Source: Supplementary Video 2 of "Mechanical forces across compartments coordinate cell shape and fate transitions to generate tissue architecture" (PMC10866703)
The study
The authors film the skin of intact mouse embryos, measure forces and build a computer model to ask how a flat epidermal sheet forms hair follicle placodes, the local epithelial thickenings that give rise to hair follicles.

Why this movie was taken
It is part of the description of tissue movement in unperturbed skin; a companion movie shows E14.5. A whole, living embryo at embryonic day 15.5 carries a membrane-targeted Tomato reporter (R26R mT/mG), so cell outlines appear white. The view is in the plane of the basal epidermis. Left: the membrane signal. Right: the same field with green arrows from particle image velocimetry (PIV), giving local direction and size of movement; the first frame has no arrows. Placodes are not outlined or labelled. Spinning disk confocal, ×40 air objective, one frame every 10 min for 2 h 30 min; clock in h:min. Scale bar 20 µm.

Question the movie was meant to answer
How do cells in the basal layer move over time at this stage, and does movement differ between placodes and the surrounding epidermis?

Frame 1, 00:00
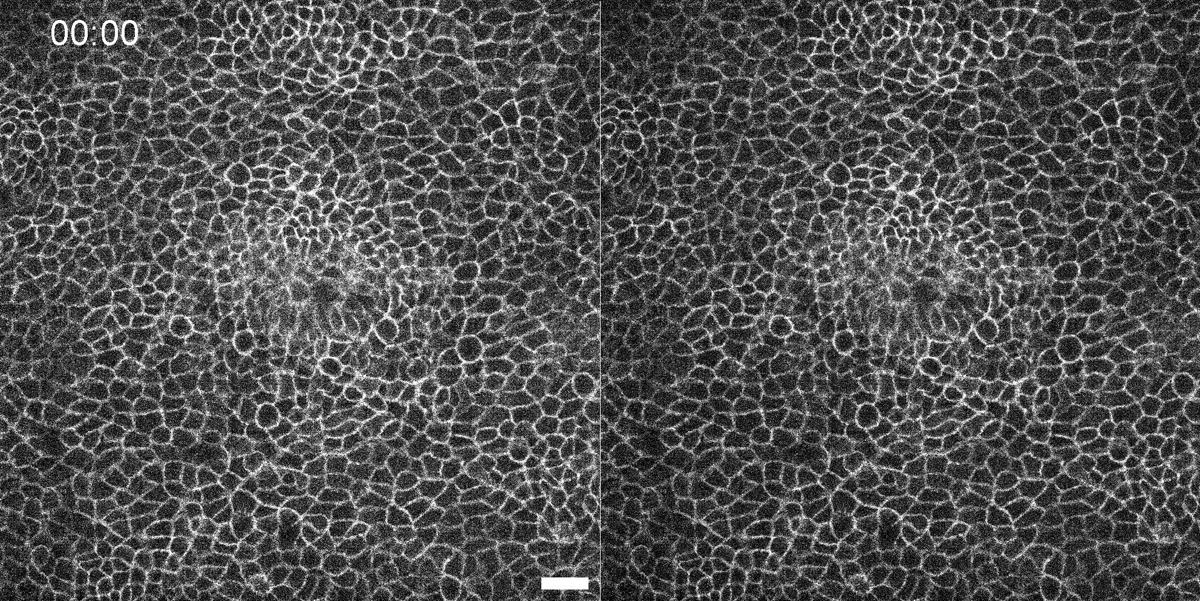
The basal epidermis is a continuous sheet of adherent, dividing progenitors on a basement membrane, above the dermis. In developing mouse skin, Wnt and Eda signalling selects placodes, whose cells crowd together, lengthen in depth and bend downward, while FGF20 from the placode helps gather dermal fibroblasts into a condensate beneath. Inward movement of epithelial cells, shape change and oriented division can all contribute, with forces coming from the epithelium or the underlying dermis. This recording asks whether placode cells and their neighbours move differently.

At E15.5 the sheet already looks regionalised. Near the middle of the field, small membrane profiles crowd together and blur into a hazy core, so this is probably a placode whose tall, tilted cells are leaving the imaging plane. Cells on one flank appear drawn out toward the core, as expected if they lean into a bending bud, whereas the interplacodal cells farther out are larger and polygonal. A second crowded patch at the field's edge may be another placode. Large, round cells with smooth, bright outlines, several bordering the central cluster, are probably in mitosis, so growth continues around it. A single time point cannot show whether cells are flowing inward.

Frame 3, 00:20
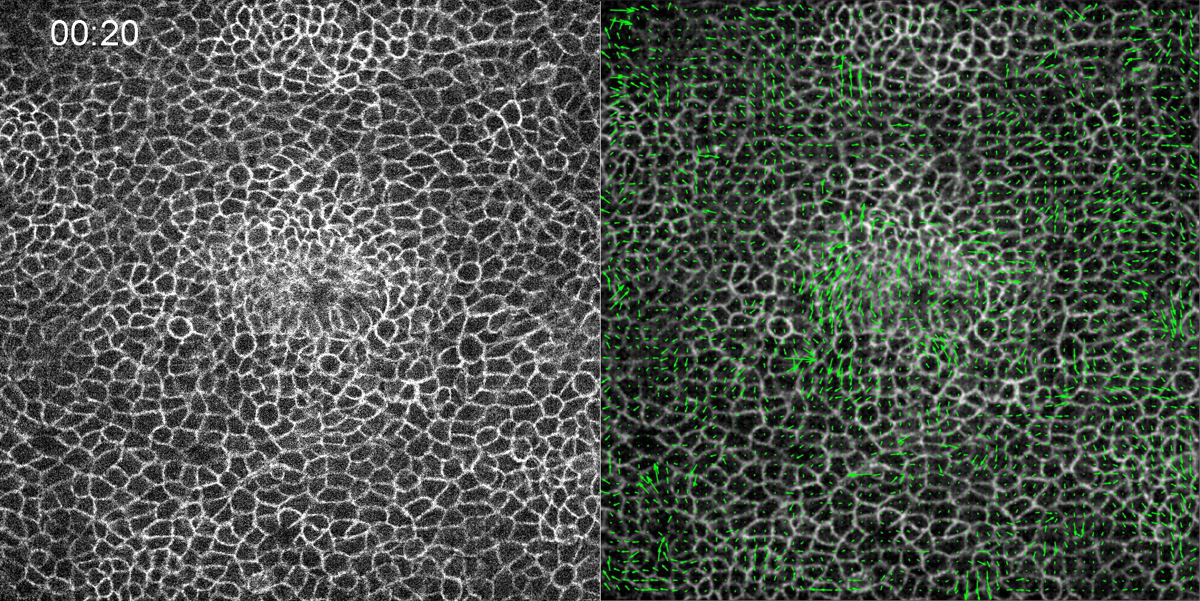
The placode moves differently from its surroundings, converging and then largely stopping. In the first ten minutes, PIV vectors on every side of the crowded core point toward its centre and outlines shift inward by about half a micrometre, while interplacodal patches show no such convergence. By 00:20 only a weak net inward tendency remains, with many vectors on one flank running past or away from the centre.

Inward flow would fit placode cells constricting or tilting as the bud deepens, pulling attached neighbours with them. However, because these cells are probably tilted, a small change in focal depth, or tissue settling as filming starts, would also shift their outlines radially, and such a shift could reverse. Rounded cells near the core also shift inward, by about 0.3–0.6 µm, so the movement is not confined to tilted outlines, but it is a small fraction of a cell's width. Several remain round without visibly dividing, which is compatible with mitosis lasting longer than this interval. Long vectors at the field margins are less reliable, so the regional difference remains provisional.

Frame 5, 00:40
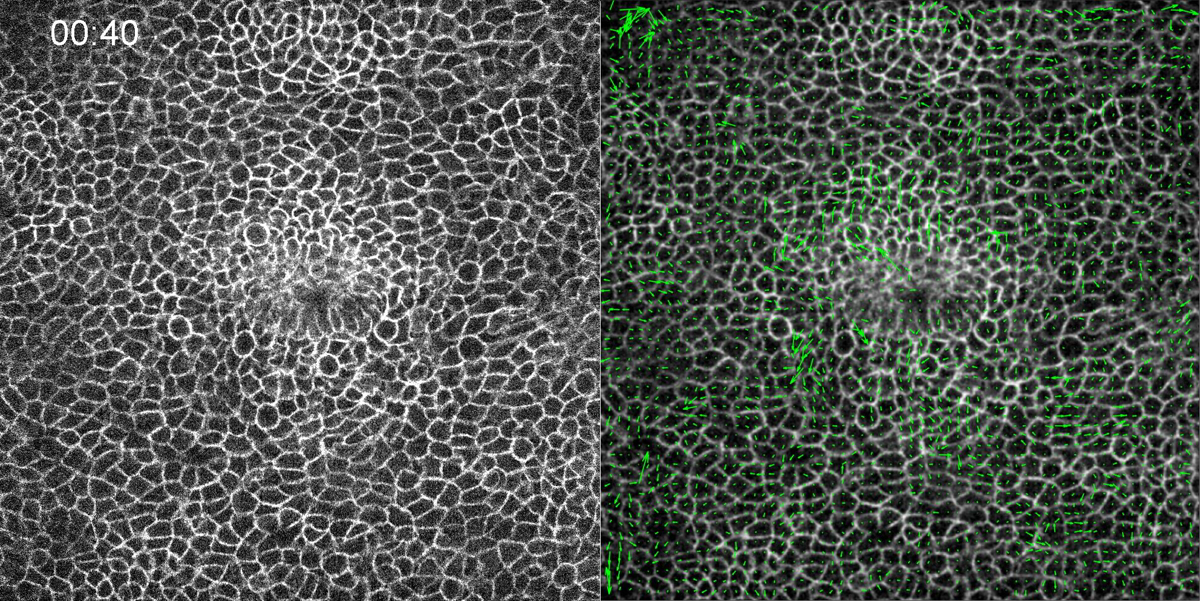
The placode keeps its inward-bent shape, but its cells still show no sustained net flow toward the centre. Its membranes now read more clearly as fine spokes around a small dark hub, as expected if tall cells fan around a depression and are cut obliquely. The hub was already faintly present, so this could be slight deepening or a small focus change.

Long, aligned vectors on one flank at 00:30 still point inward and cross the core, but they largely fade by 00:40, when the net motion is slightly outward. Rounded cells beside the placode shift by about half a micrometre or less per frame, much like the outlines around them, so cell travel and shifting of tilted outlines cannot be separated here. Interplacodal cells also largely keep their places, apart from local bursts of vectors.

One cell on the placode flank has rounded up since 00:20 and now stands out as large and round, possibly in mitosis. Several others have stayed round for 40 minutes without visibly dividing, so their mitotic identity remains unconfirmed.

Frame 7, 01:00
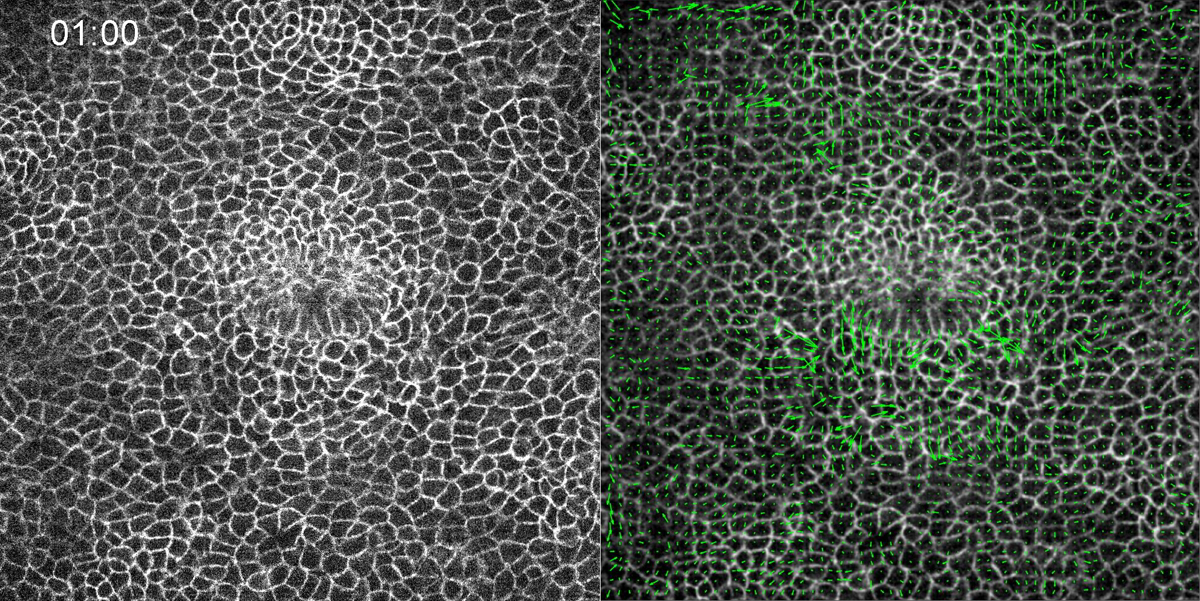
A cluster of rounded cells around the placode loses its rounding almost together, probably as mitosis ends. Between 00:40 and 01:00 about six of nine give up their smooth circular outlines, and smaller profiles occupy their places. One, well outside the radial fan, elongates by 00:50 and becomes a close pair by 01:00, probably daughters. The cell that rounded on the placode flank is replaced by two small profiles by 00:50, about 30 minutes after it began rounding. Another just outside the fan is elongating at 01:00, with a newly rounded cell beside it, and two stay round. Not every loss shows a clear pair, so some cells may have divided in depth or left this plane. Some of the longest, most disordered PIV vectors lie at these sites, so they probably record membranes reshaping more than cells migrating.

The placode itself now spreads slightly: its radial spokes become longer and clearer on one flank, and by 01:00 outlines on all sides drift outward by 0.1–0.3 µm. The cells are therefore not flowing inward in this plane. The bud rim may be widening as more cells tilt, or the optical section may be slightly deeper. A coherent patch of vectors in distant interplacodal epidermis shows that bursts of movement are not confined to the placode.

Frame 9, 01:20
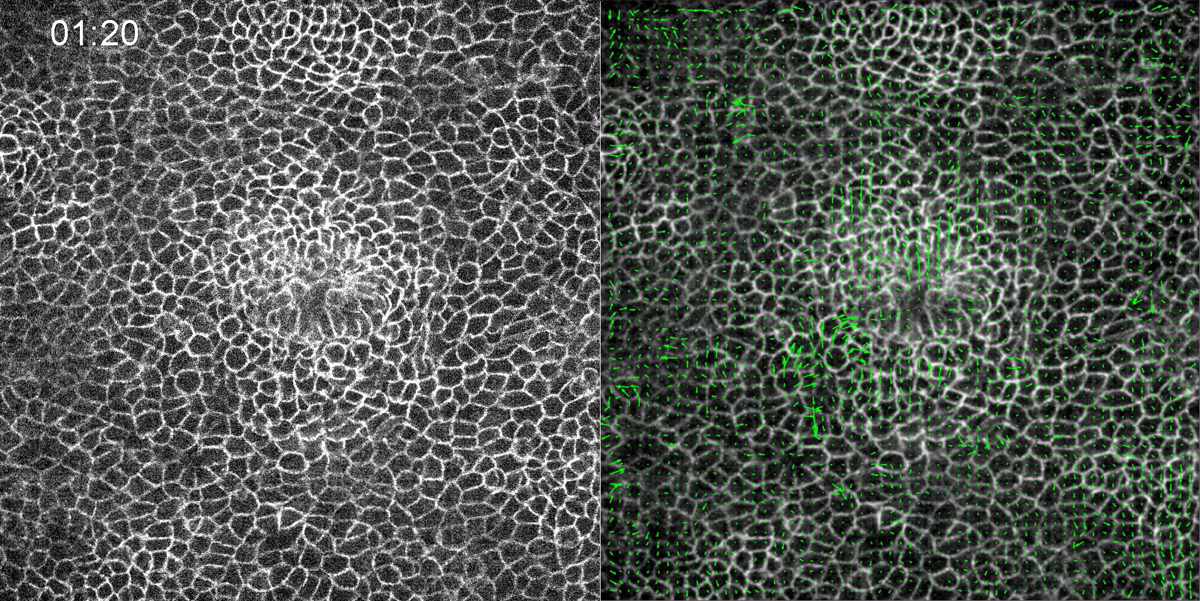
The placode keeps its bent, fan-like form and goes on spreading slowly outward, though the leading side changes. At 01:10 the flank that was spreading at 01:00 still carries the longest outward vectors. By 01:20 these have mostly gone, some nearby vectors point back toward the hub, and longer aligned vectors run from the core out through the opposite flank. Averaged around the hub, outlines have moved outward in every frame since 00:40, at about 0.2 µm per ten minutes, whereas interplacodal patches show no consistent spread. A gradually widening rim of tilted cells would fit, and so would a slow change of optical section.

Radial membranes now fan more clearly around another side of the hub, so more of the rim's cells may be leaning inward, though focus could contribute. The rounded cells beside the placode turn over: by 01:10 the elongating cell has become a pair and another rounded cell has been replaced by smaller profiles, while by 01:20 three neighbours have newly rounded up. One lies within the strongest local swirl of vectors; mitotic shape change could explain that swirl. Most interplacodal cells keep their neighbours and move little, and the earlier distant burst has subsided.

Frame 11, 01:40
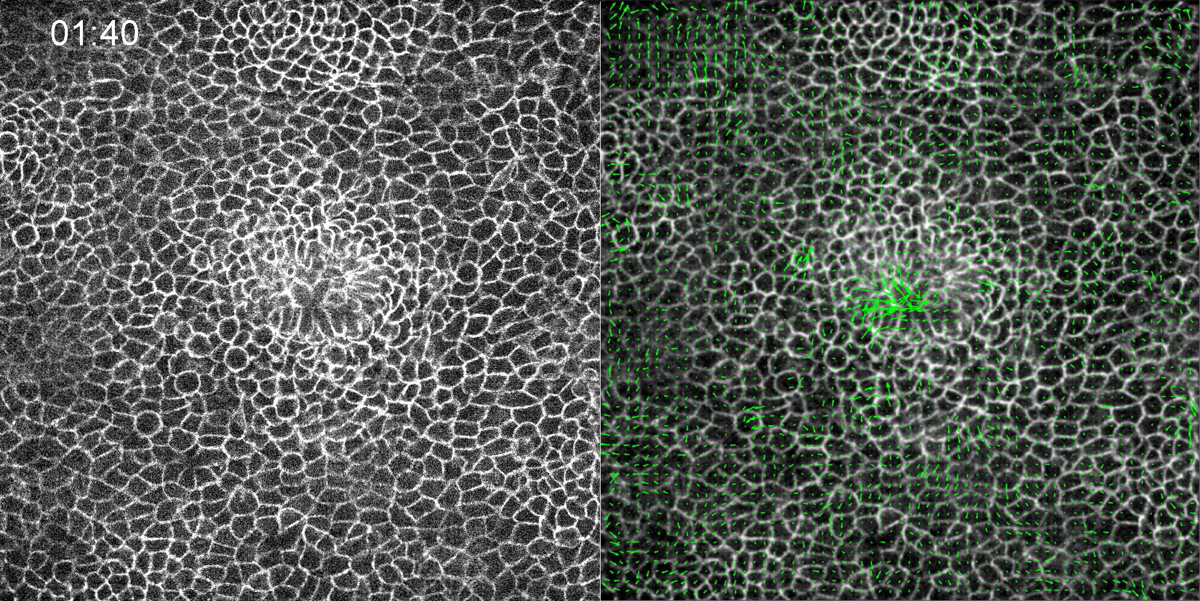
The placode's roughly hour-long outward motion ends, and inward motion begins on one side. At 01:30 vectors still run from the core out through one flank, much as at 01:20, with two other sides spreading slightly. By 01:40 these have faded, and long vectors crowd the hub, mostly converging on it from one adjoining flank. Averaged over the placode, this inward shift is much weaker than the convergence of the first ten minutes. Radial membranes now surround more of the hub, suggesting that tilted cells line more of the bud's rim. A local squeeze or deepening of the bud could draw these outlines inward. However, cells just outside the fan barely shift, and closely spaced oblique membranes can mislead PIV, especially if the focus changes, so bulk inflow is not established.

Beside the placode, the swirl of vectors at 01:20 subsides, and several smooth, round profiles stand there by 01:40, including at least one newly rounded. This supports mitotic rounding as its source. Another rounded cell appears in the distant epidermis, so probable mitotic entry is not confined to the placode border. Interplacodal movement otherwise remains small.

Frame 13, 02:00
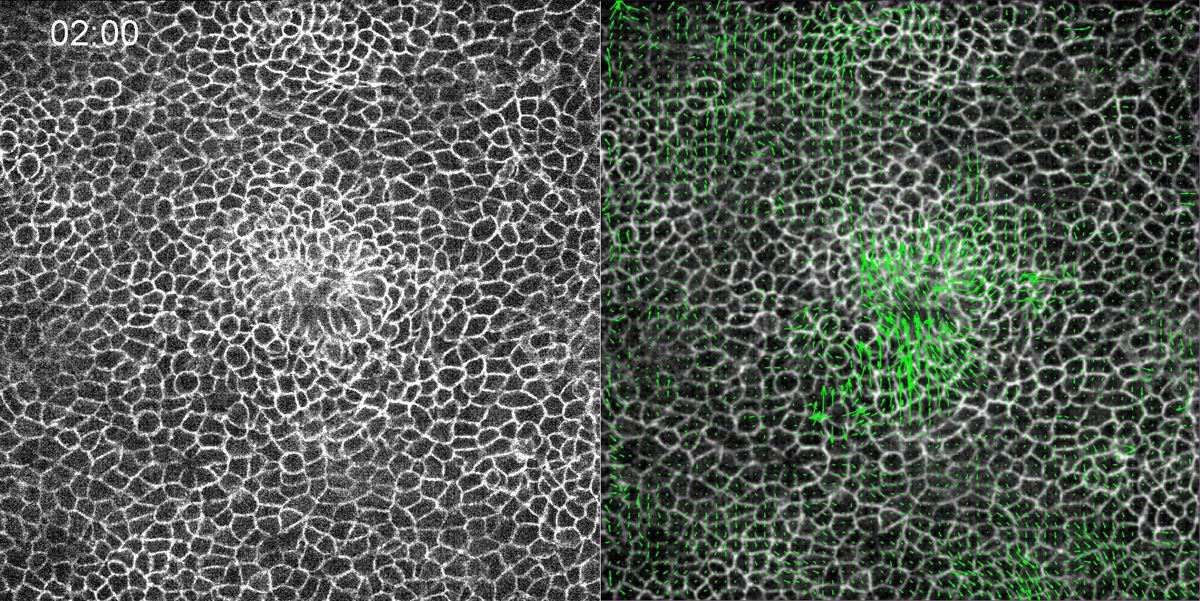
The placode's inward motion, limited to one flank at 01:40, continues and recruits more of the bud. At 01:50, vectors from one flank run toward the hub and meet opposing vectors on its far side, so all sides converge on average. By 02:00, long, aligned vectors extend from outside the radial fan toward the hub, fastest on one flank at about 0.8 µm in ten minutes, joined by inward vectors from two other sides. On the remaining side they point outward, so convergence is incomplete and partly a shift across the core.

The epithelium is probably constricting or tilting as the bud deepens, drawing attached neighbours along, although the hub enlarges little and a focus change could still contribute. Several rounded cells on the rim move with this stream, by about 0.7–1.4 µm in twenty minutes, while one farther out does not, so the rim takes part but displacement stays a fraction of a cell's width.

Farther along that flank, vectors splay from one blurred cell that is rounding up. Beyond another side, a cell that had stayed round since 00:00 flattens by 02:00 and leaves two small profiles, probably after a slow division. Coherent patches also appear in interplacodal epidermis near the margins, but most of the surrounding sheet between them moves little.

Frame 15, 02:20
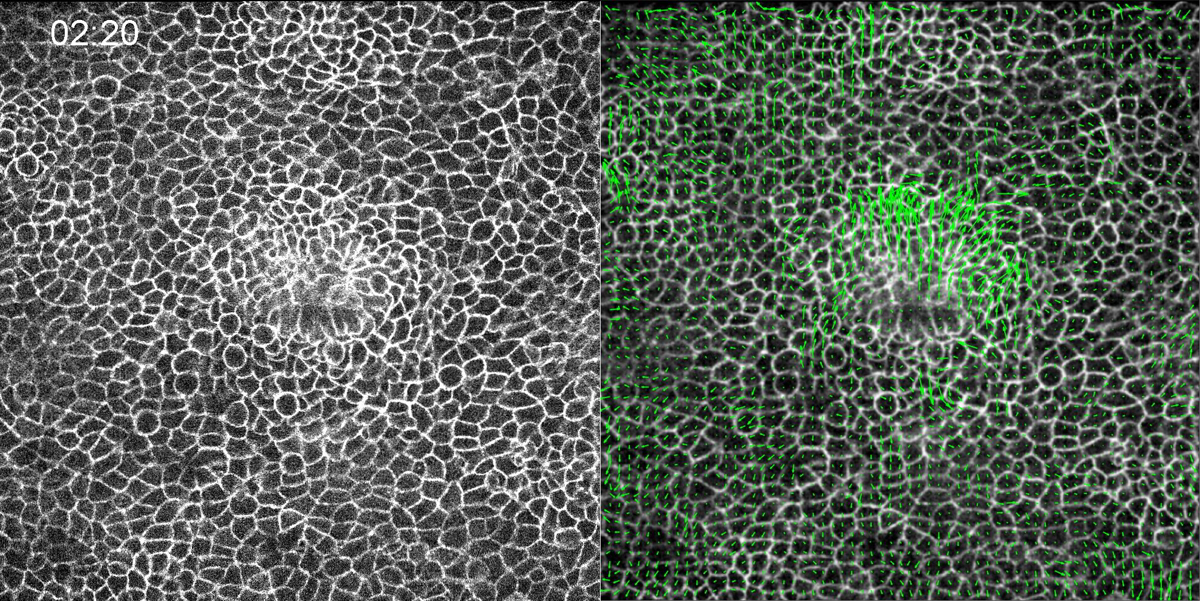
The placode reverses rather than continuing to draw cells in. By 02:10 vectors on the flank that had streamed toward the hub mostly point outward, while others already run from the core through the opposite side. By 02:20 the first flank is largely quiet, and long, aligned vectors fan outward across the other side of the bud, about 1 µm in ten minutes. My 02:00 suggestion of constriction pulling neighbours along is therefore weakened.

The dark hub is not larger than before, but it is now bounded on one side by a straight edge and bordered by parallel oblique membranes, giving it a slit-like form. Its lining cells may lie more steeply tilted or be cut at a different depth, and the edge could partly be a seam between imaged depths. Widening of the rim could push outlines outward in this plane, but a focal shift could do the same. Several rounded, probably mitotic cells beside the hub persist almost in place on the quiet flank, arguing against bulk flow there, and another cell rounds up within the bud's rim by 02:10.

The probable second placode at the margin also shows a brief burst at 02:10 that then fades. Most interplacodal cells keep their positions, despite weak coherent drift toward the field's edge.

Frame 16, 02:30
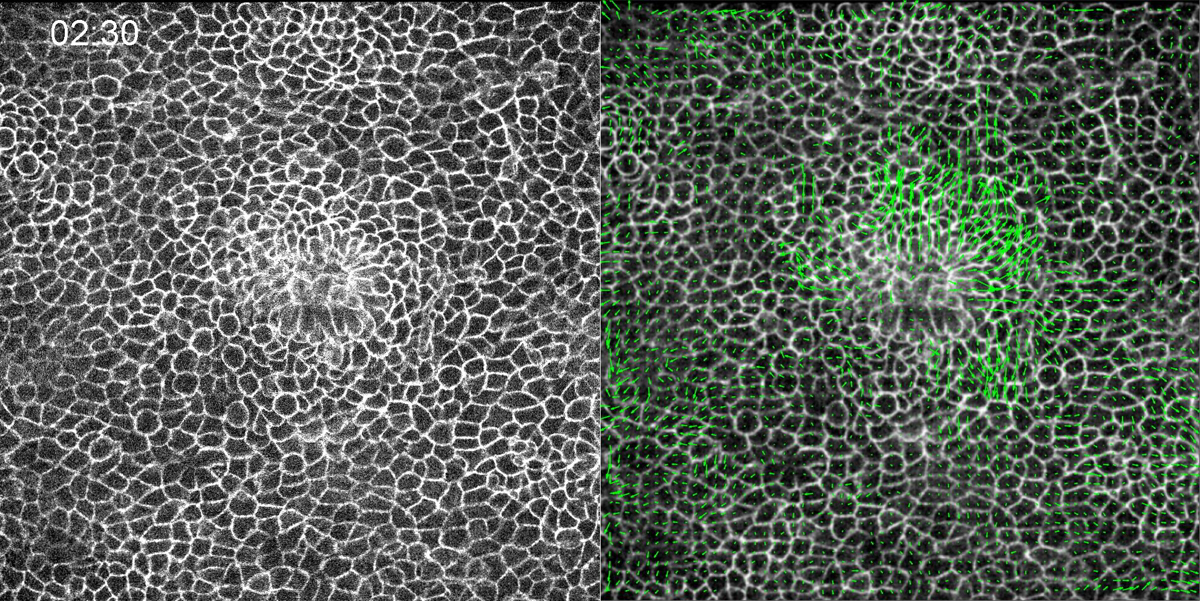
The placode ends the recording with its outlines spreading from the hub on most sides, not just across one flank as at 02:20. Outward vectors persist on that flank and now extend to both adjoining sides and part of the opposite flank, which had fallen quiet. A one-way sway therefore explains this last interval less well. The long radial membranes around the slit-like hub have sharpened, so bending of the bud with a widening rim is possible, but a slightly different optical section through a fan of tilted cells would also give near-radial divergence. Several rounded, probably mitotic cells near the hub also shift outward, but by only 0.2–0.3 µm in these ten minutes, so mass outward migration is unlikely.

Interplacodal cells mostly keep their neighbours, with only weak drift toward the margins. Over 2 h 30 min, placode motion is stronger than in the surrounding epidermis but alternates: inward to 00:30, outward to 01:30, inward to 02:00, then outward. The phases nearly cancel, leaving a net change of about half a micrometre, so this plane shows no sustained inward flow, while movement in depth remains unresolved.

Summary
The basal epidermis is an adherent, dividing sheet in which placode cells crowd, tilt and bend toward the dermis while staying attached to interplacodal neighbours. From 00:00, the probable central placode has small, crowded profiles and a hazy core. By 00:40, its membranes form spokes around a small dark hub, as expected if tall cells are cut obliquely around a bud. By 02:20–02:30 that hub is slit-like with one straight edge but no larger, so deepening is not shown.

Movement within this region alternates in phases of about half an hour to an hour. It converges from all sides at 00:10, fading by 00:30; spreads slowly outward from 00:40 to 01:30; converges again, less evenly, from 01:40 to 02:00; then turns outward to 02:30. About six of nine rounded cells around it lose their rounding between 00:40 and 01:00, some leaving pairs, and others round up from 01:20. Most interplacodal cells keep their neighbours and move little. The sheet therefore retains its overall arrangement while the bud's tilted cells are locally active.

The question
The movie answers partly. Outlines in the probable placode move faster and more radially than in the surrounding epidermis: at 00:10 they converge by about 0.5 µm in ten minutes, at 02:20–02:30 they spread by about 0.3 µm, and interplacodal patches show almost no net convergence or spread. The difference varies with time, being slight at 00:40, and interplacodal bursts and margin drift also occur. The phases nearly cancel, so this plane shows no sustained flow into the placode; in the E14.5 companion, the placode converges through most of the first 70 minutes. Some rounded cells near the hub shift with the surrounding outlines, so the motion is not only tilting, but all shifts are small beside a cell's width. One unmarked central placode, no depth view and possible focus changes leave downward movement and its driving force unresolved.

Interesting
1. Rounded cells turn over in two groups and can last long: one stays round for about 110 minutes before two small profiles replace it. They may be slow mitoses, perhaps slowed by filming. In the E15.5 companion with a nuclear reporter, two rounded cells examined carried condensed chromosomes, one throughout 80 minutes. Mitosis is therefore likely; enrichment at the placode border is uncertain, and two cells round within the bud itself. Testing would need phospho-histone H3 staining and counts per cell across many placodes.

2. Placode motion reverses. This could reflect pulsed contractility or elastic recoil, but focus shifts are a serious alternative. In the E15.5 side-view companion, the placode base descends about 2 µm and then rises again within 50 minutes while the flanking epidermis hardly moves vertically, so reversals are not unique to this plane, although a drifting section could mimic them. My confidence in a biological pulse is low. Fast volumetric imaging with a myosin reporter, followed by acute myosin inhibition, would separate these explanations.

3. The fan becomes lopsided: by 02:30, long parallel membranes line one side of the slit. The bud may be tilting along a tissue axis, as planar-polarised follicles do through cell rearrangements over many hours (PMC10499026), or the section may be oblique; the straight edge could also be a seam between imaged depths. My confidence in asymmetry is moderate, in its cause low. Three-dimensional segmentation with known body axes, in control and Vangl2-mutant embryos, would test this.

